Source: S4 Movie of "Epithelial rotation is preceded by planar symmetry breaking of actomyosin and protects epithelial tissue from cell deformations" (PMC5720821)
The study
Fly egg chambers are covered by a single-layered follicle epithelium that can rotate around the anterior-posterior axis. The authors film non-muscle myosin II at the basal surface of this epithelium, in egg chambers cultured outside the fly, and test what the atypical cadherin Fat2 does in its behaviour.

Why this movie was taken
It is the fat2 mutant (fat2 58D/103C) at stage 1/2, the stage called rotation initiation, to be compared with a control of the same stage. Green is MRLC::GFP, the tagged myosin regulatory light chain, expressed in flies lacking the endogenous protein. Red is a membrane dye marking cell outlines. It is a single-panel confocal view of the basal surface, anterior to the left. Frames are 6 s apart, 50 frames, with a printed clock from 00:00 to 04:54 (min:s). Scale bar 5 µm.

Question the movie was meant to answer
How does the myosin signal behave at the basal surface of follicle cells without Fat2 at this stage, and does its movement have any preferred axis or direction?

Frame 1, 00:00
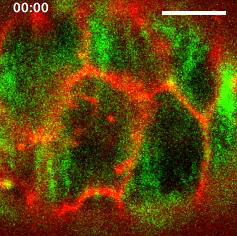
The follicle cells here form the single-layered sheet around a young egg chamber, seen at the basal surface where they grip the basement membrane through integrins and actin bundles. Non-muscle myosin II, reported by MRLC::GFP, pulls on basal actin there; because this tagged light chain replaces the endogenous one, its signal should follow most of the motor, though not its activity directly. In normal chambers, the cells crawl together over the matrix, perpendicular to the anterior-posterior axis, so the whole chamber rotates. Fat2, an atypical cadherin at the cells' basal edges, is known to be needed for this rotation and for aligning basal actin across the tissue. The movie asks whether basal myosin still moves, and along which axis, when Fat2 is missing as rotation would be starting.

At the outset, myosin is unevenly distributed between and within cells. One posterior cell carries a dense patch beside its border, while two neighbouring central cells have myosin-poor middles. Several cells hold short streaks or elongated clusters, many running roughly across the anterior-posterior axis, probably along actin bundles. Some local filament order therefore seems present without Fat2, but a single frame cannot show whether the myosin travels, or in which direction.

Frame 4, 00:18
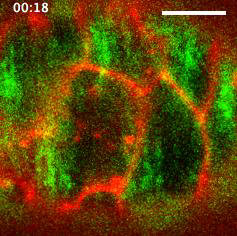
Basal myosin is being redistributed within tens of seconds, and each cell does so on its own schedule. The dense patch in the posterior cell fades steadily over these 18 s, while the patch in the far anterior cell and the streak in the upper posterior cell grow brighter. A change of focus or bleaching would tend to shift neighbouring cells together, so opposite trends favour local assembly and disassembly of myosin filaments, probably through light-chain phosphorylation and its reversal, though slight local tilt could contribute. The clusters stay elongated across the anterior-posterior axis and mostly change strength in place; no shared direction of travel is evident yet.

The cell outlines barely shift, so these cells are not visibly migrating over this short interval. In the central cell, a dye-rich body slides along the posterior border and joins the membrane at the cell's corner while smaller dots move inside, probably endocytic vesicles or membrane folds, showing that the tissue is alive and active.

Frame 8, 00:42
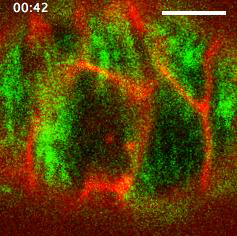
The central cell now builds a strong myosin pulse along its anterior side. Two thin streaks there change little until about 00:30, then thicken and merge within some 12 s into a broad patch elongated across the anterior-posterior axis, while the cell's middle stays myosin-poor. The patch's brightest part also extends along that long axis, away from the nearby cell edge. Recruitment of motor to existing actin bundles probably explains most of the gain, though contraction could also draw clusters together.

The neighbouring cell just posterior to it does the reverse: its streaks weaken and faint myosin spreads through its once-dark interior. In the upper central cell, a single streak gives way to several clusters. A sharper anterior border on the central cell hints at a small focus shift, which may exaggerate its gain, but cannot easily explain these differing changes.

So without Fat2, myosin accumulates along a local axis, yet the cells share neither timing nor an evident direction of travel.

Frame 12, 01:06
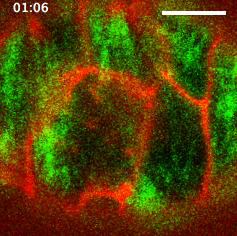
Myosin in the posterior central cell now concentrates at one end. At 00:48 to 00:54, fine streaks and dots line up across the anterior-posterior axis in its interior. They then fade through most of the cell, leaving a few dots near the end where a small cluster beside the dye-rich corner grows into a dense patch by 01:06. The patch could be fed by motor drawn along actin bundles or recruited locally; 6 s sampling does not let me follow individual dots, and with no clear membrane around it, it might belong to an adjoining cell.

The central cell's pulse meanwhile weakens after about 00:48, shrinking to a narrower streak, probably as filaments disassemble. The upper central cell brightens while its posterior neighbour's focal spot disperses. Outlines sharpen and spread slightly, so a small focus change may contribute, but not these opposite trends. Basal myosin thus keeps a local axis without Fat2, while shared timing or direction remains absent.

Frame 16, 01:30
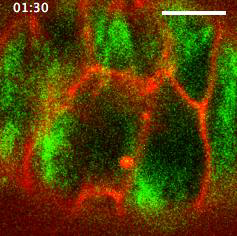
The posterior central cell keeps its myosin at one end instead of letting the pulse pass. Its patch stays dense for these 24 s, while the dots beside it blur into a graded haze that spreads along the border and over the near half of the cell; the far half stays poor in myosin. Since the patch now grades into this haze, it more likely belongs to this cell than to a neighbour, probably as recruitment spreads outward from it.

Elsewhere, myosin again lines up across the anterior-posterior axis: the posterior cell's focal spot gives way to a long streak, the upper central cell holds two parallel bands, and the central cell's anterior streak persists. These changes share an axis but no direction of travel.

The dye-rich body rounds up, leaves the corner and travels about 2 µm back along the border, so it had probably docked there earlier, not fused. The cells themselves show no sustained migration.

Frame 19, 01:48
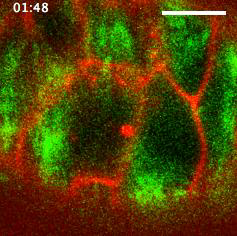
The central cell runs a second, weaker myosin pulse on the same side as its first. Its narrow anterior streak persists to 01:36, then broadens and peaks near 01:42, about a minute after the earlier peak, while the cell's middle remains myosin-poor. Reusing this site suggests that actin bundles or adhesions there persist between pulses and capture motor again.

The posterior central cell instead sustains its patch. From 01:36 a small separate cluster appears nearer its posterior border, at the same cell end, which looks more like new recruitment than the patch travelling. The posterior cell's long streak weakens and breaks up, so neighbours remain out of step and no shared direction of travel emerges.

In the last 6 s all outlines jump together by about 0.7 µm, about equally anteriorly and across the chamber, while myosin does not move. Drift or rotation of the chamber would carry both, so the two signals were probably captured or aligned separately. Relative to the outlines, the dye-rich body advances slowly, then moves about 1.1 µm along the border in those 6 s, fast enough for motor-driven transport.

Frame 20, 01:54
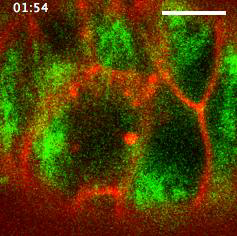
The posterior central cell keeps adding myosin at its already enriched end: the small cluster near its posterior border grows within these 6 s beside the sustained patch, while the cell's far half stays poor in myosin. This supports local recruitment, probably onto actin already anchored there. The central cell's second pulse stays on its anterior side but looks slightly narrower, too small a change to call its decline. In the upper central cell, the two parallel bands merge into a more continuous cluster, so the local axis is not equally clear in every cell.

All outlines shift back together by roughly 0.8 µm, posteriorly and across the chamber, undoing the earlier jump, and again the myosin clusters stay where they were. This cannot be follicle cell migration, which runs at only about 0.2 µm per minute in rotating stage 1 chambers (PMC12424739). It is better read as a mismatch between the two signals, so it is neither tissue movement nor directed flow of myosin. The dye-rich body moves with the outlines, so its fast run has paused.

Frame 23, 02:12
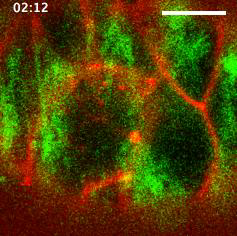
The cells keep remodelling myosin at established sites while their neighbours follow different schedules. In the posterior central cell, the small posterior cluster persists until about 02:00, then fades, whereas the main patch stays dense and its haze spreads along the anterior border, toward myosin on the near side of the upper central cell. The small cluster therefore looks like a brief local recruitment beside a longer-lived site. The central cell's second pulse loosens into narrower streaks and draws back from its far end, probably as filaments disassemble. Meanwhile, the posterior cell rebuilds a bright focal spot and the upper posterior cell gathers diffuse myosin into oblique clusters, so the cross-axis order is imperfect.

The central cell's border farthest from its upper neighbour straightens, and its corner moves inward by somewhat under 1 µm relative to the other outlines. Contraction could do this, but so could a neighbour's push or slight refocusing on the curved surface. The upper central cell's profile also narrows slightly along the anterior-posterior axis. The outlines otherwise jump and return as a block while myosin stays put, so the overlap of myosin with the corner at 02:12 need not be real. No shared direction of myosin travel or sustained migration appears.

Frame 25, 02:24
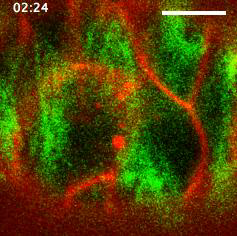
The posterior central cell gains a second dense cluster beside its main patch, and myosin now forms a faint oblique streak from the posterior side of the upper central cell down toward that patch. Recruitment along a pre-existing bundle would explain both. The central cell keeps its anterior band, and the posterior cell's focal spot dims and elongates across the anterior-posterior axis, so the cells still act separately.

Over these 12 s, the outlines jump about 1.2 µm anteriorly, mostly in the last 6 s, while every main myosin cluster stays within about 0.1 µm. The outlines move as a block and the dye-rich body goes with them. Membranes swaying above a matrix-anchored cortex would need severe shear, whereas separate capture or alignment of the two signals would give just this. Measured against the outlines, myosin would falsely appear to flow posteriorly.

For the same reason, the signal that overlapped the central cell's corner at 02:12 cannot be assigned from that overlap, which weakens the case for corner contraction.

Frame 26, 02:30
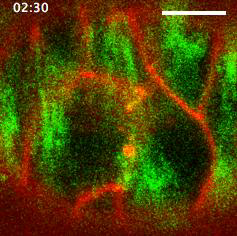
Myosin strengthens along the oblique streak that runs down the posterior side of the upper central cell toward the posterior central cell's patch, which makes it the clearest line in the field by 02:30. The patch itself stays dense and changes little, and the central cell keeps its anterior band. Gain along a fixed line, with no cluster seen moving down it, fits recruitment onto an actin bundle better than transport, though flow along the line cannot be excluded. In the upper posterior cell, the cluster remains bright and oblique.

Within these 6 s, the outlines and the dye-rich body swing back together by about 1 µm, posteriorly and across the chamber, and again the myosin stays put. The mismatch therefore works in both directions. It opens an apparent gap between the upper posterior cell's myosin and its posterior border, and it places the posterior central cell's second cluster on the border with the central cell. Neither change needs any movement of myosin, and neither can settle which cell owns that cluster. A reversal this quick is neither migration nor directed myosin flow.

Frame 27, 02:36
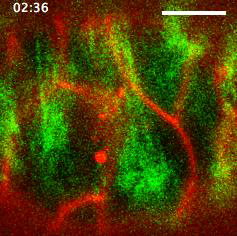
Myosin keeps building along the line between the two central cells. The oblique streak sharpens from the upper central cell into the posterior central cell, a second one starts beside it, and the posterior central cell's patch broadens at the near end. This fits continued recruitment along bundles that converge on the patch. The central cell's anterior band and the upper posterior cell's cluster change little, so the gain is local.

The outlines lurch anteriorly again, this time by about 2 µm in 6 s, carrying the dye-rich body with them, while all myosin stays in place. The upper posterior cell's border now cuts through its own cluster, and the upper central cell's streak overlaps a junction. This is far too fast for migration, and a muscle-driven jolt of the chamber would be expected to disturb myosin in some frames too, which it never does. Separate capture or alignment of the two signals remains the likeliest cause. The border between the central cells is therefore misplaced by up to 2 µm in this frame, and it cannot settle which cell owns the new myosin. No consistent direction of myosin travel emerges.

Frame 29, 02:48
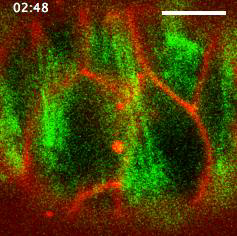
Myosin now lines up in two long, nearly parallel streaks that pass from the posterior side of the upper central cell, along the border between the two central cells, into the posterior central cell's patch. They lie about 1 µm apart, reach roughly 10 µm and tilt about 15° from the cross-axis direction. Dye-marked membrane lies between them for part of their length, so they may be bundles in neighbouring cells on either side of a shared border. The patch they join becomes slightly smaller and more fibrous, probably as motor moves onto, or is retained on, these bundles while the dense clusters start to disassemble. The posterior half of that cell stays dark.

In the upper posterior cell, a compact oblique cluster persists above a brighter interior, and the central cell's band resolves into finer parallel streaks, so neighbours remain unsynchronised.

The outlines and dye-rich body swing back posteriorly and across the chamber by about 1.6 µm, in two steps, almost undoing the last lurch, and myosin does not follow. Complete signals jumping past each other fit a capture or alignment offset, not shear or rotation, so anterior myosin flow cannot be inferred against these borders.

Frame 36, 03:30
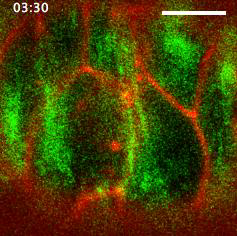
The long myosin streaks between the central cells peak near 03:00 and then slowly weaken, while the central cell builds a third pulse on its anterior side. Around 03:00 to 03:18 the streaks run almost unbroken from the upper central cell into the posterior central cell and fan apart as they reach its patch. By 03:30 they are fainter, and the one along the border with the central cell is the sharper. Their straightness and persistence for over half a minute suggest loaded actin bundles under tension, though actin is not labelled here.

The central cell's fine anterior streaks thicken by 03:06 to 03:18 into a broad band that reaches over 1 µm further along its long axis, regaining ground lost since 02:00; by 03:30 it is softer and dimmer. Peaks near 00:48, 01:42 and now suggest repeated recruitment to lasting bundles, without a strict rhythm. The extension could be spreading recruitment or flow.

The posterior central cell's patch runs down, leaving a small cluster at the same end. The far anterior cell brightens into an elongated cluster, and the posterior cell regains a focal spot. The outlines hardly jump now, so these opposing changes are easier to trust: the axis is shared, but not timing or a sustained direction.

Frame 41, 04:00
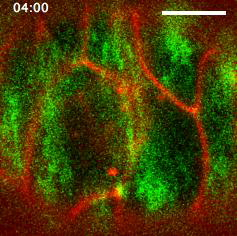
The posterior central cell fires its long-lived myosin site again as the central cell's third pulse ends. Its small remaining cluster gains haze by 03:42, then condenses into a dense patch by 03:54 to 04:00 at the same cell end, with the far half still poor in myosin. The site had only paused, which probably means its actin or adhesions outlast each pulse. The long streaks between the two central cells fade to a short remnant along their border.

A compact myosin dot also forms at the corner where the central cell, the posterior central cell and the cell beyond them meet. It follows weaker dots along that border, brightens sharply at 03:48 and stays in place. Because it sits on a junction and outlasts the pulses beside it, it is probably cortical myosin loaded where three cells pull on one point.

The central cell's band dims and loosens from about 03:42, leaving streaks across the anterior-posterior axis, while faint myosin gathers at its end next to the upper central cell. The posterior cell's focal spot spreads into haze. Outlines move little, so these opposing trends are probably real. There is still no common direction of travel.

The dye-rich body fades in place while a second one brightens nearer the corner, so this is not one body running there. Another dot slides posteriorly along the upper posterior cell's border.

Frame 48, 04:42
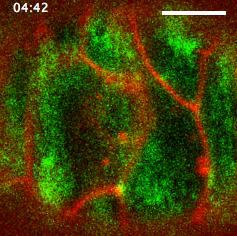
The central cell starts a fourth myosin pulse on its anterior side, now concentrated at the end farthest from the upper central cell. Small streaks and clumps gather there from about 04:06, close into a ring by 04:24 and fill into a dense patch by 04:42, while the rest of the band stays hazy. No cluster visibly travels down the band in this interval, so local recruitment is likelier than flow. The posterior central cell relaxes again: its patch holds until about 04:24, then breaks into dimmer dots. Both cells favour the same end, but at different times, and the upper central cell fills in broadly instead, so this does not establish a shared direction.

The far anterior cell dims, while the upper posterior cell's cluster tilts toward its posterior border. The last streak between the two central cells fades after 04:12, as their border broadens, perhaps partly with focus. The myosin dot at their shared corner persists.

The dye-rich body near the corner does not vanish: it leaves the corner and runs about 3 µm along the central cell's posterior border between 04:06 and 04:36, near 0.1 µm per second, then stops. It repeats the route and direction of the first body's run, which suggests motor transport along a fixed track. From 04:30 another, soon two-lobed, swells on the posterior central cell's posterior border, probably a membrane fold or endocytic body.

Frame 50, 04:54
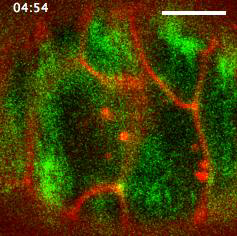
The follicle cells end the movie as they began, each running its own myosin cycle at the basal surface. The central cell's fourth pulse remains in place on its anterior side, and its two bright parts become more continuous by 04:54. The posterior central cell continues to relax, its patch fading to a mottled haze, probably through filament disassembly, while the compact dot at the corner it shares with the central cell persists. Over the same 12 s, the upper posterior cell consolidates its cluster into a stronger oblique band, and the posterior cell rebuilds a focal spot near its upper posterior neighbour.

Across nearly five minutes without Fat2, myosin is still recruited and lost repeatedly at preferred sites, often in clusters elongated across the anterior-posterior axis. I see no shared direction of travel. Sustained migration is not evident either, but five minutes at the stage 1 rotation speed, about 0.2 µm per minute (PMC12424739), would amount to only 1 µm, so slow movement could be missed.

The swollen dye-rich body on the posterior border, already two-lobed, separates further into two, either by fission or as neighbouring vesicles move apart.

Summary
The follicle cells form a sheet that grips the basement membrane, and their basal myosin II pulls on actin bundles there. Without Fat2, myosin is still recruited and lost within tens of seconds, on a separate schedule in each cell. The central cell builds pulses on its anterior side that peak near 00:48, 01:42 (weaker) and 03:10, with a fourth starting near 04:06 and still strong at the end. The posterior central cell gathers myosin at one end by 01:06, sustains it, loses it after 02:48, rebuilds it by 04:00 and fades after 04:24. From about 02:12 myosin also builds along the line between the two central cells. It becomes two parallel streaks about 10 µm long, strongest near 03:00 and almost gone by 04:18. From 03:48 a compact dot persists at a three-cell corner. Reuse of the same sites suggests that actin or adhesions outlast each pulse.

Cell outlines jump as a block by up to 2 µm, mainly between 01:48 and 02:48, while myosin stays within about 0.1 µm. This is probably separate capture or alignment of the two signals, not tissue movement. I see no collective migration.

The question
The movie answers partly. Myosin stays dynamic without Fat2, and its texture lies roughly across the anterior-posterior axis throughout, most clearly in the streaks of 02:48 to 03:18. The control of this stage shows a similar axis, including some oblique bundles, so basal order of this kind does not need Fat2 at this age; basal actin is reported to lie across the axis before chambers form (PMC7961075). No direction of travel is shared: matching the myosin pattern over 12 s gives a mean displacement below 0.03 µm, where an imposed 0.1 µm was recovered. The axis of movement is less certain, because elongated streaks plus noise give the same apparent cross-axis preference. From 04:06 to 04:42 a patch grows in place, which favours recruitment there. If the myosin frames were aligned afterwards, uniform drift or slow rotation would be hidden. One chamber of each genotype cannot isolate Fat2's contribution.

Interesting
1. The central cell reuses one site at intervals of about 55 to 90 s, shorter than the 6 to 8 min modelled for later-stage oscillations (PMC4759631). Lasting adhesions could store this site. I am fairly sure of the reuse, less of the rhythm. Imaging myosin with actin and integrin markers in longer movies would test it.

2. The long streaks cross from the upper central cell into the posterior central cell's territory, partly on either side of shared membrane. They could be bundles aligned across a border, perhaps related to the supracellular actin network known from later stages (PMC7174421). Confidence is moderate for the streaks and low for the link between cells. Labelled actin and mosaic myosin would test it.

3. Two dye-rich bodies leave the same corner of the central cell and run 3 to 3.5 µm the same way along its posterior border, at 01:06 to 01:48 and 04:06 to 04:36. A polarised track may survive without Fat2, or two runs may agree by chance. Confidence is low; tracking vesicles with a microtubule marker in many cells would test it.

4. The upper central cell's profile narrows from about 6 to 4 µm along the anterior-posterior axis between 01:30 and 02:48, and stays under 5 µm at 04:54. A block jump cannot change this width, so it is real deformation or a different optical plane; confidence is moderate to low. Fast z-stacks with a junction marker would distinguish them.

